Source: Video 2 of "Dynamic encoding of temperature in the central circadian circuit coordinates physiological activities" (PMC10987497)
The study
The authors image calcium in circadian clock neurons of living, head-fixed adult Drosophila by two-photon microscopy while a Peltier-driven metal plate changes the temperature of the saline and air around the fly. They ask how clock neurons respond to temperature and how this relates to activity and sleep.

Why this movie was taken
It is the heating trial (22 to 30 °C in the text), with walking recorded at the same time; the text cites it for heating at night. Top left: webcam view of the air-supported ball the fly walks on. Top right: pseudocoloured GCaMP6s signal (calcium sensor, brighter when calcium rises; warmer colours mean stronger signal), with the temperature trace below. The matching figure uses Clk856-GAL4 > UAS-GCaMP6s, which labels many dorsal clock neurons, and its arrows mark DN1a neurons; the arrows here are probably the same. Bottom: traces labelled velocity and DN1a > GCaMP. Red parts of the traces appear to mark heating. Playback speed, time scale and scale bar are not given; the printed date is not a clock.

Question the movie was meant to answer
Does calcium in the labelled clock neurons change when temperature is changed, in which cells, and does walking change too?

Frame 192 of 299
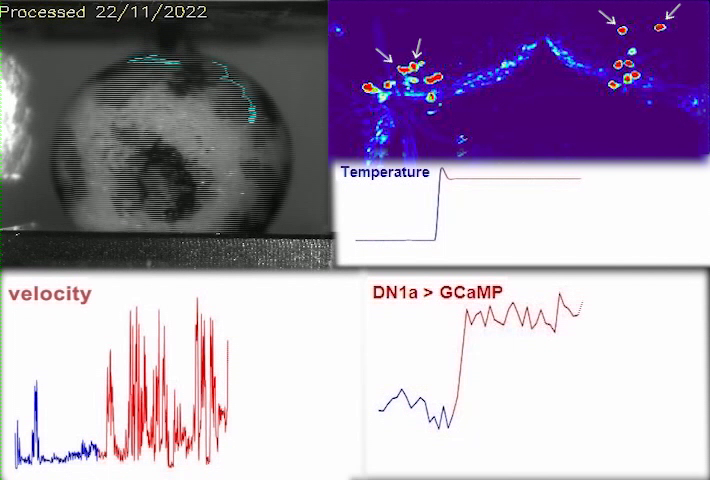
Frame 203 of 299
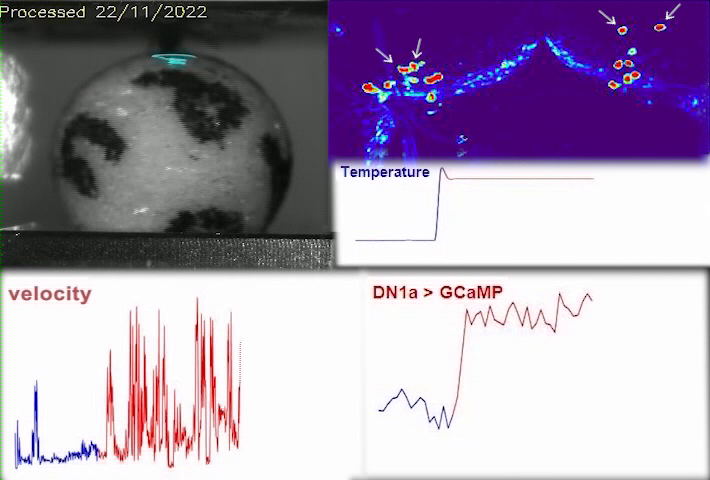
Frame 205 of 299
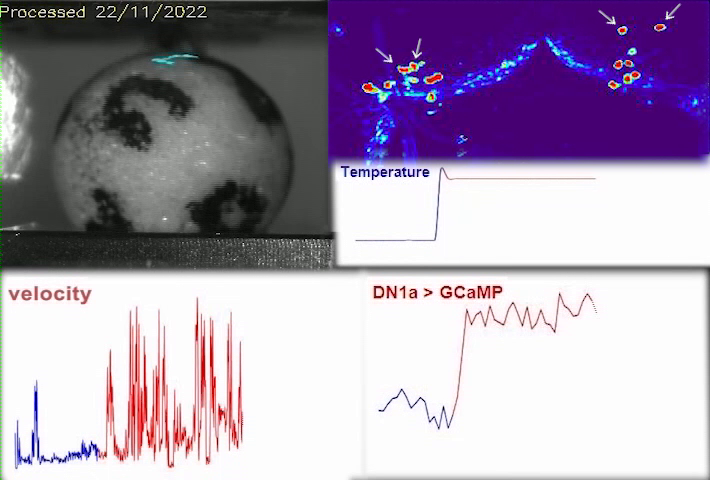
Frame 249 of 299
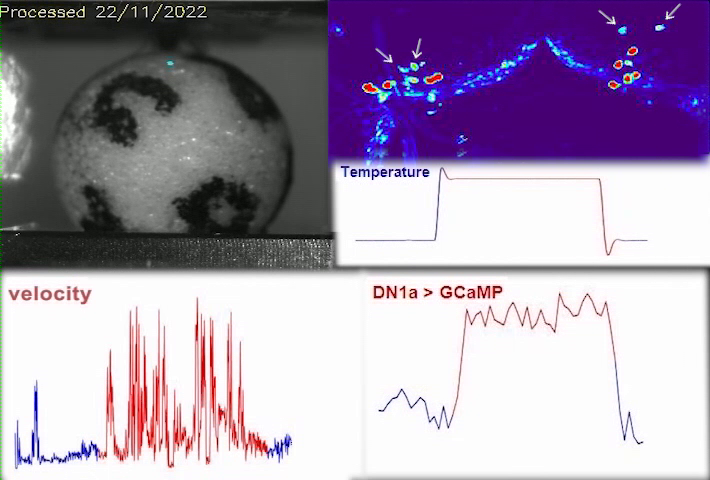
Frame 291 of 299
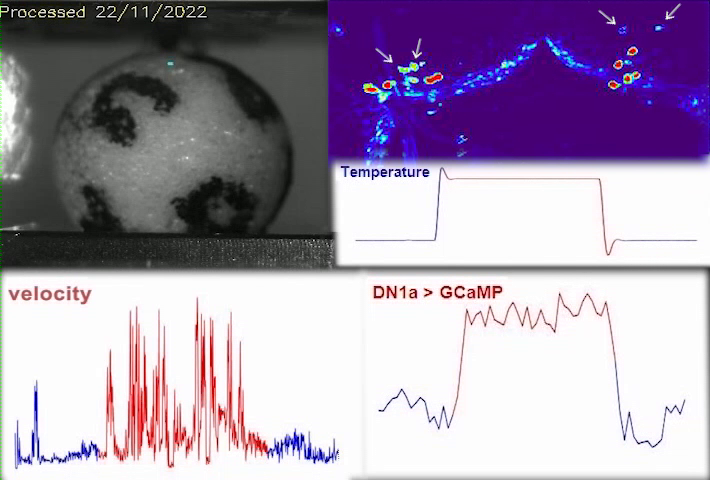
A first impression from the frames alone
A neighbouring clock neuron mirrors DN1a and overshoots after cooling. Seen: this cell is mid-level before heating, holds at first and then fades slowly in warmth. It climbs to the display ceiling once cooling dims the DN1a cells and stays there, above its pre-heating level, although temperature is back at the starting value. Its rise is evident by about 224-233, after the arrowed cells are already half dim at 216. Established: cooling activates DN1p in other work. Inference: it could be a cold-activated DN1p, or a cell inhibited by DN1a and released when DN1a falls silent. The lag after the DN1a fall and the persistence at steady temperature fit release or rebound better than a direct report of temperature, but do not prove it.

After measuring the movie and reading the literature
One clock neuron brightens after warming ends
In one trial of one fly, one clock neuron beside the heat-activated DN1a cells became and stayed brighter than before once the fly was cooled back, but it did not dim when the DN1a cells first lit up, so it does not simply mirror them; the cause is untested.

The decisive tests are missing: there is one fly, one trial, no unsaturated trace and no DN1a silencing. What follows is one cell, 1 of 10 unarrowed cells compared.

That cell really does brighten after the fly is cooled back. On an ordinal colour index it is 4.03±0.07 before heating, 3.09 late in warmth and 5.86 at the end, against a volume-to-volume scatter of 0.12. The image does not drift sideways, and bright neuropil is at its dimmest, about 0.8 of baseline, while this cell climbs. The overshoot is thus cell-specific in the pixels. It reaches the display ceiling, so its size is a lower limit, and an axial shift is not excluded.

The rest of the first reading weakens. The fade in warmth is partly shared by the field: neuropil falls about 15-20% between frames 100 and 200, leaving a smaller dip after division (4.04 to 3.45). The cell mirrors DN1a only after frame 204 (correlation -0.91); in warmth it is +0.05 and before heating +0.60. The first reader's own check, a dip during the spontaneous DN1a jump, fails. The cell also hardly falls when heating drives DN1a to the ceiling. Simple tonic inhibition is therefore unlikely; rebound after minutes of inhibition is not excluded.

Timing does not decide it. The cell's half-rise follows three DN1a cells by 4-8 frames but precedes the fourth. Its first small step appears before or with the plotted cooling, as walking stops. Panel synchrony is uncertain, and the saline lags the Peltier by of the order of 100-150 s.

By position the cell fits DN1p on the same group's later criterion; this is inference. A left cell, L388, rises on cooling too, but its excess over baseline is no larger than another cell's; n2 does the opposite. The best account, about even odds, is a cold-excited or rebounding DN1p.

The source paper does not describe this cell. It concedes that some DN1p and DN2 respond and were not pursued, plots anticorrelated DN1p and DN2 and a decaying DN3 overshoot after heating. No Fig. 1g row clearly matches. I found no clean repeat in the three other functional movies. It is a modest new case of a known kind; unsaturated traces across flies and DN1a silencing would test it.

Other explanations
1) Release or rebound from DN1a inhibition (about 20%). FOR: strong anticorrelation after frame 204; lag behind 3 of 4 DN1a cells; DN1a activation inhibits DN3 (Fig. 4f-g) and DN3 overshoots in Fig. 7c. AGAINST: no dip during the spontaneous DN1a jump, almost none in early warmth with DN1a at ceiling, and it leads the fourth DN1a cell. Simple tonic inhibition is unlikely; rebound after minutes of inhibition is not excluded.
2) Axial shift or optics (about 15%). FOR: neuropil brightness changes around the temperature steps, and n2 falls as the target rises. AGAINST: 25 sections over 75 µm, stable registration and centroid. The movie is probably already motion-corrected (Methods), so lateral registration says little about depth.
3) Locomotor state or spontaneous activity (about 15%). FOR: walking stops near frames 203-208, about when the first step appears, and one trial cannot exclude coincidence. AGAINST: the fly is equally still in frames 30-75 with the cell at baseline.
4) Display scaling alone: rejected, because neighbours and neuropil move differently.

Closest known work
Nearest opened: PMC10987497 (source). Same: this trial, anticorrelated DN1p and DN2 (Supplementary Fig. 1i), a DN3 overshoot after heating (Fig. 7c). Differs: the DN3 overshoot decays; a sustained overshoot in a DN1p-like cell is not described. PMC12361518 (same group, 2025, opened in passages): says a subset of DN1p and DN3 is inhibited by higher temperature and gives the anatomical criterion; no overshoot in the passages read. Yadlapalli et al. 2018 Nature: not found in the open collection, not opened; from established knowledge, DN1p inhibited by heating and excited by cooling. PMC5233985: abstract opening only, thermosensory circuit and siesta timing. Left as new: only the sustained post-warming overshoot of one cell.

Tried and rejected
Lateral drift and field-wide gain as causes of the rise: rejected. Warm fade as purely cell-specific: rejected. Whole-movie mirroring of DN1a: rejected. Lag as evidence for release: not accepted, because the target leads one DN1a cell, the saline lags the Peltier and panel synchrony is uncertain. L388 as a second overshoot: withdrawn; only its cooling rise stands. Video 5 as a per-cell repeat: not accepted, the gain sits beside a matching loss. Walking stop as sole cause: unlikely from the earlier still period. Match to a Fig. 1g row: none convincing by eye. A check returned nothing and was redone as checks.

